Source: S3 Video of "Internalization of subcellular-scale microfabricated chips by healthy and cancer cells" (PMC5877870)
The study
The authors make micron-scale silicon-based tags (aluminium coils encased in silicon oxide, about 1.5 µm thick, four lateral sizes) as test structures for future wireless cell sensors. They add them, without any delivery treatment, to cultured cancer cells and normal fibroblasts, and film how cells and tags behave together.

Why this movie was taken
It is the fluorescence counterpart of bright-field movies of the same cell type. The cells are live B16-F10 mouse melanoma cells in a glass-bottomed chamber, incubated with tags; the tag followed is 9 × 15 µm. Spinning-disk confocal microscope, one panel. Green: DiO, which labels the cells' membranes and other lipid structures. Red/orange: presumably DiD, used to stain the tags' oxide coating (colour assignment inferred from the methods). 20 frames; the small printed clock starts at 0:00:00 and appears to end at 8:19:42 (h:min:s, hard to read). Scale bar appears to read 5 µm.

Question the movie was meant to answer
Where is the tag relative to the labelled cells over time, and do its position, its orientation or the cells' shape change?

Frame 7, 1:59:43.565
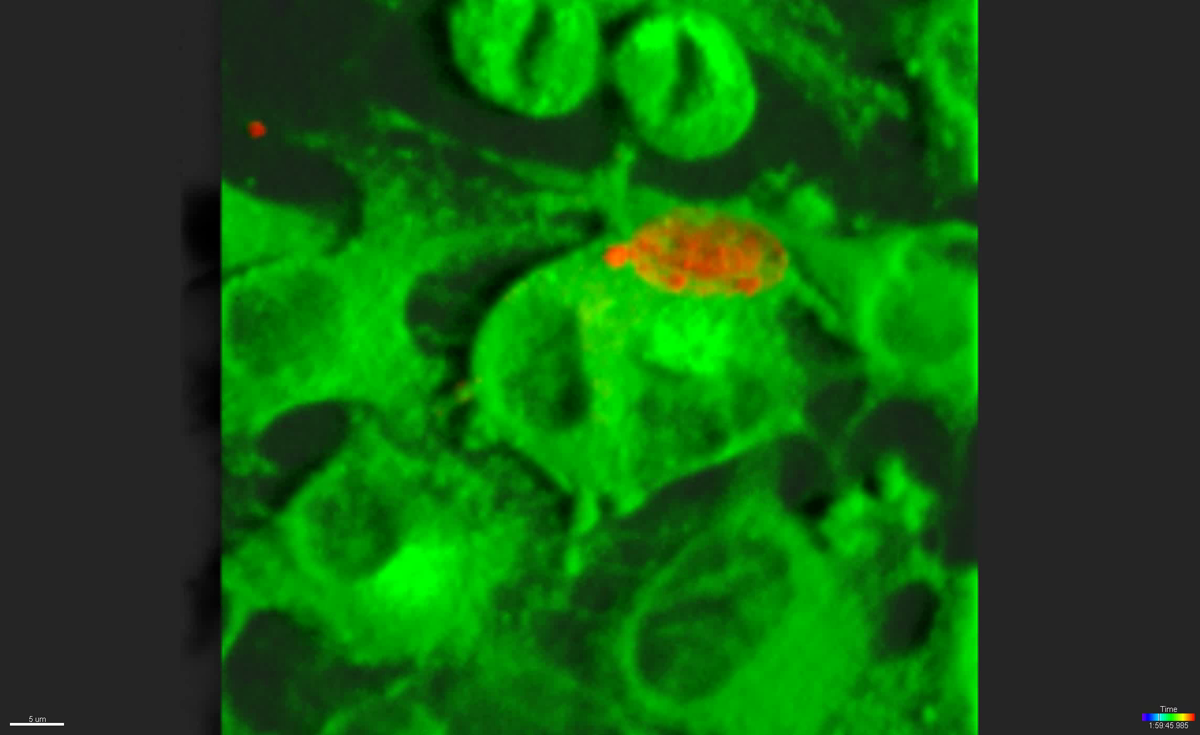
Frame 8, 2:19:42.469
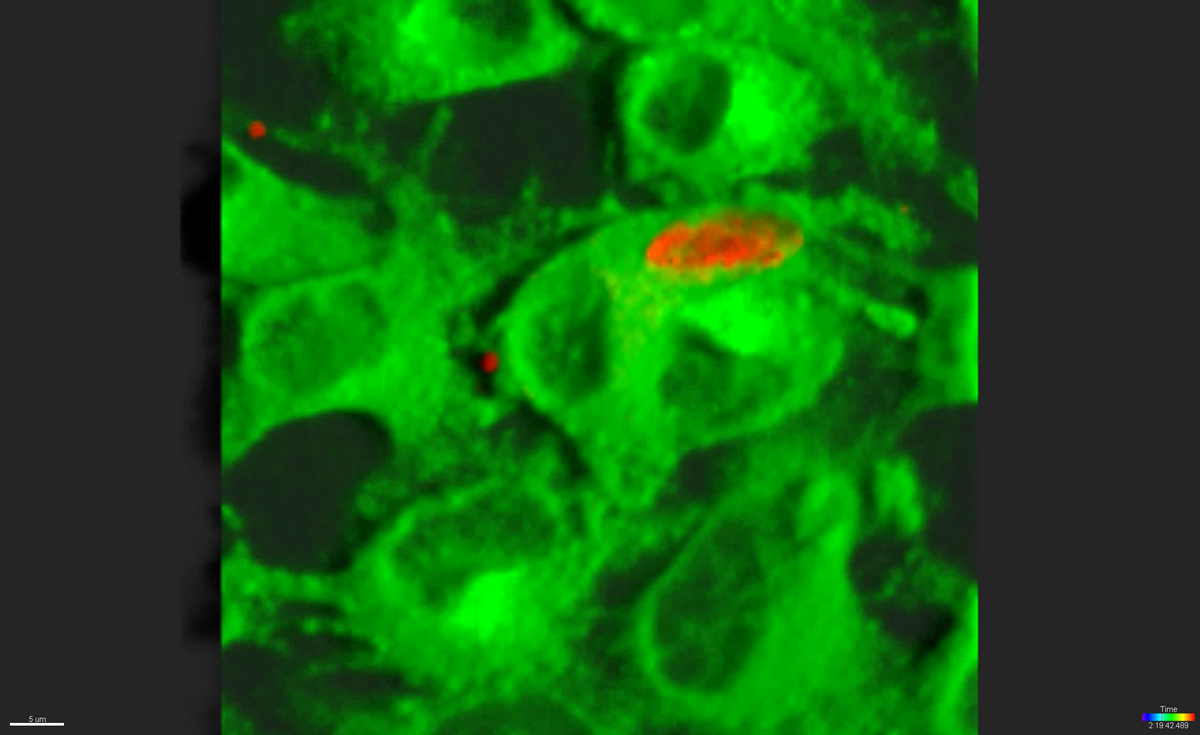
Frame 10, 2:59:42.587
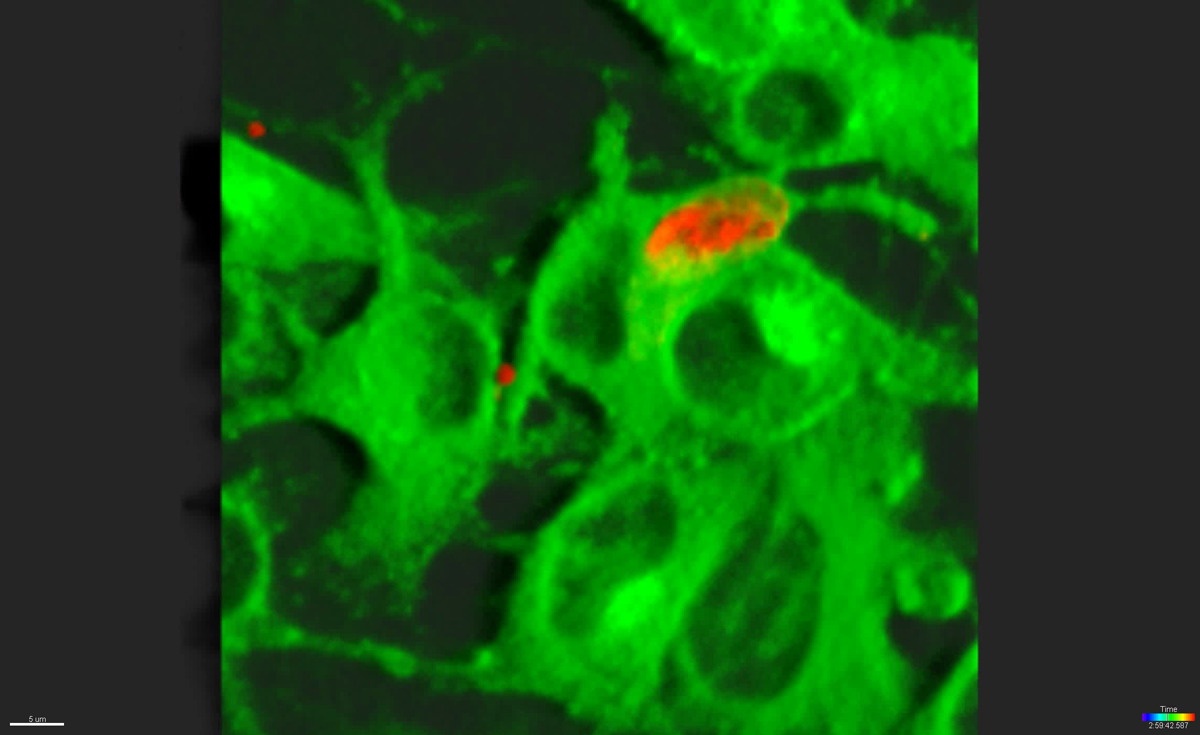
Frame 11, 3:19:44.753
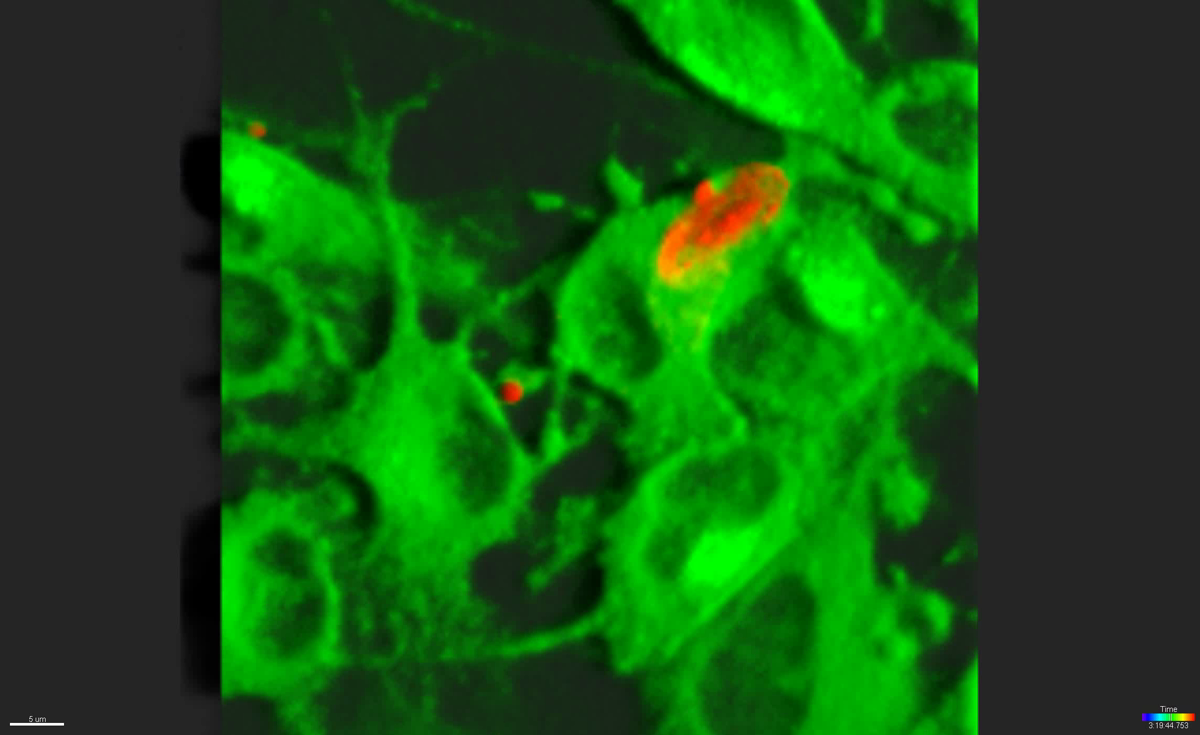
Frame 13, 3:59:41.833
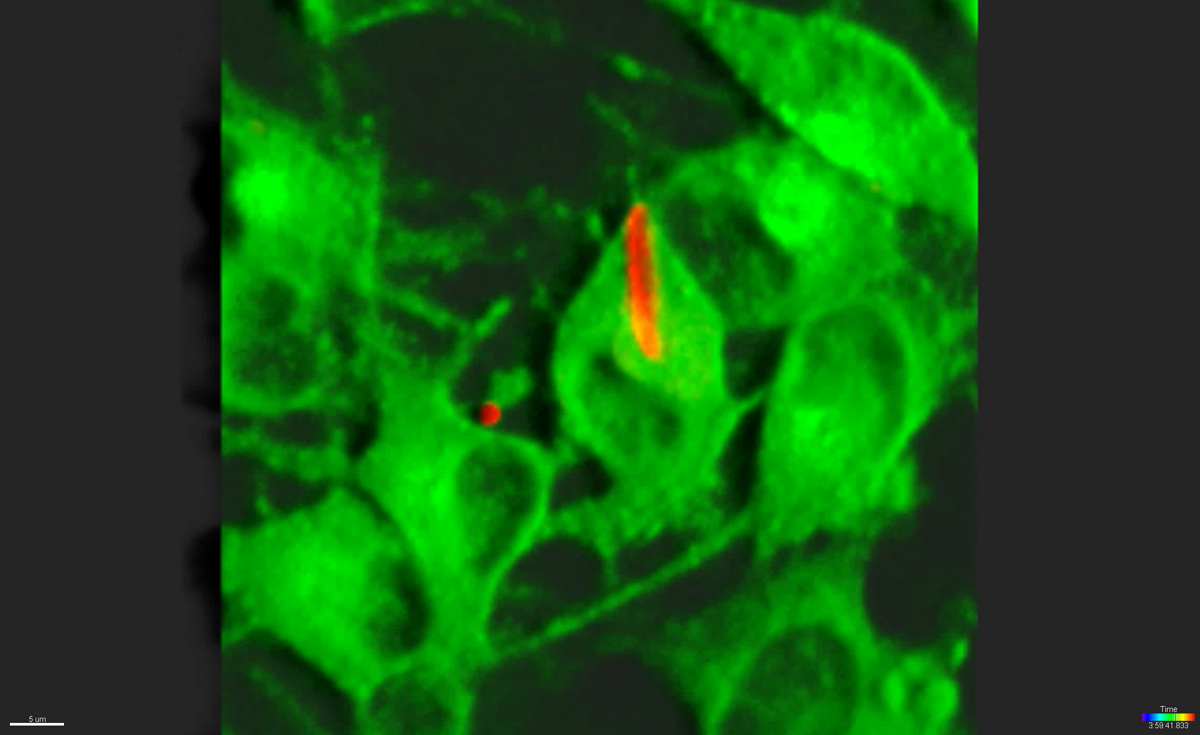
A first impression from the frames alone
The tag turns one way only, by roughly 145-155 degrees in total, through parting, rounding and settling. Frames: the tag's long axis advances counterclockwise as displayed in almost every 20-minute interval, with no clear reversal. It goes from about horizontal (frame 7) to roughly 40 degrees (frame 11), 97 (frame 13), 120 (frame 16) and 153 (frame 20). From frame 12 the end with more DiO overlap can be followed as the same end, so the later turn is not an end-for-end ambiguity. The notes report the pieces but not the total or its single direction. Inference: random jostling should sometimes reverse, so persistence suggests a sustained torque, such as a neighbour's shear followed by asymmetric retraction, or a rotating cortical or cytoplasmic flow. Chiral actin flows are known in some other adherent cells. One cell cannot separate chirality from chance geometry, and the display handedness is unconfirmed.

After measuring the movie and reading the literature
A swallowed chip turns as its cell rounds
In one melanoma cell, a silicon chip turned about 155 degrees in one direction over 4.3 hours, but it had turned about 90 degrees the opposite way just before, and the later turn coincided with the cell leaving a neighbour and rounding up, so nothing here shows a built-in handedness.

What is not established comes first. No test of cause was possible: there is no z-series of this cell over time, no force measurement and no actin label. The tag's angle was not measured against the cell outline, and the nucleus could not be followed reliably after frame 15. Everything below concerns one tag in one cell.

The question was whether a 9 x 15 um silicon tag carried by a melanoma cell turns persistently one way, as if under a sustained torque.

The core observation holds for the stated window. From frame 7 to frame 20 the projected long axis moves from about -4 to 152 degrees counterclockwise, 13 of 13 steps in the same direction. The enlarged clock shows that the movie ends at 6:19:42, so this took 4 h 20 min.

The window, however, begins at a reversal. In the red channel the same tag stands near 85 degrees at frame 3, near 28 at frame 5, and is horizontal by frames 6-7; it had just turned about 90 degrees clockwise. 'One way only' describes part of the movie. The turn is also three-dimensional: by frame 12 the plate has gone from face-on to edge-on, and its visible length later shortens.

The speed is not steady. The tag turns fastest while its carrier parts from a neighbour (frames 10-13), again as the cell rounds (frames 15-18), then nearly stops. During parting the nucleus turns the same way, by about 35-58 degrees against about 80 for the tag. Later the tag passes from radial to lying along the rounded edge, as judged by eye. Late nuclear readings scatter, so tag motion relative to the nucleus is unresolved. Shape-coupled turning is my preferred account, at about 65%, but it is inferred.

No fixed direction appears in the 2 of 4 opened movies that I tracked. In S2 a tag turns clockwise, counterclockwise, then clockwise. S1 steps are balanced. Against my reading, long near-monotone windows were rare in S2, though that track had errors and its frame interval is unknown.

The passages of the source paper I read do not mention rotation. They do say cells under fluorescence did not survive longer than a few hours, a plausible but untested cause of the rounding. S2 Fig shows a similar on-edge tag in a round cell.

The nearest paper opened reports consistently clockwise nuclear rotation at about 50 degrees per hour in isolated Caco-2 cells. One cell with a prior reversal, neighbours and unknown image handedness cannot support that kind of claim. What remains is one chip's time course.

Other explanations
1. Chiral cortical or cytoplasmic flow supplying sustained torque (about 8%). For: 13 of 13 same-sign steps; the 36 deg/h mean is near the 50 deg/h of Caco-2 nuclei. In S2, windows of 13 near-monotone steps exceeding 60 deg were rare (0-9 per stride), so such a run is not commonplace; the S2 frame interval is unknown, so this is not a matched null. Against: about 90 deg clockwise just before, bursts at shape events, near-stop at the end, turning both ways in 1 of 1 S2 cell. Image handedness unknown.

2. Local non-chiral pull or shear by the neighbour (about 17%). Overlaps with phase a; carrier and neighbour part at frames 10-12. Not separable from the favoured account without force or actin data.

3. Chance run of random jostling (about 8%). Steps in a slowly deforming cell are not independent; S2 contains large excursions of each sign.

4. Segmentation, drift or end-for-end artefact (about 2%). The turn is obvious by eye and field drift cannot rotate one object; projection remains a caveat for frames 7-12.

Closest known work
Nearest opened: PMC12387757 (passages read). Isolated Caco-2 cells show persistent clockwise nuclear rotation, seen from the dorsal side, at about 50 deg/h, with cytoplasmic circulation and rotation of dorsal microbeads. Same: long one-way turning of cell contents. Different: 22 cells with one fixed direction, isolated and circularly spread, no large internal plate. It also cites counterclockwise nuclear rotation (basement view) in zebrafish melanophores; I could not find that paper.

PMC5877870 (source; passages and figures opened): same tags and cells, on-edge end geometry shown, rotation not reported.

PMC8446022 (searched inside, a check: no match for rotat/orient/align): magnetic intracellular chips. PMC11339096 (searched inside): particle shape and uptake; orientation mentioned only for wrapping.

Abstract openings only: PMC6432717 (chiral actin swirling in confined fibroblasts), PMC5638882 (rotation of endocytic gold nanorods), PMC7279308 (nanowire chips in HeLa cells).

Left as new: only the time course of one chip's turn in one cell.

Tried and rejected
Automated S2 tracking first gave a single clockwise run of about 240 deg. Viewing the frames showed it partly false: in the gap at frames 252-261 the tag went counterclockwise and unwrapping took the wrong branch. The net and long-stride S2 figures were discarded; I use the frame-by-frame run at 57-109 (no step over 35 deg) and the visually checked runs at 117-227 and 268-290. The S2 window count is reported under rivals because it goes against calling long runs commonplace; it used the same flawed track. The S1 track is noisy (steps up to 71 deg), so only its lack of bias is used. A check returned no output. Nuclear segmentation failed in frames 17-18 and is unreliable in 14 (low thresholds), 16, 19 and 20. My first draft said the bearing to the nucleus changed little in frames 14-20; that left out the 264 and 243 deg readings and is withdrawn. Nearly all calls are used, so an outline-tangent test was not run.

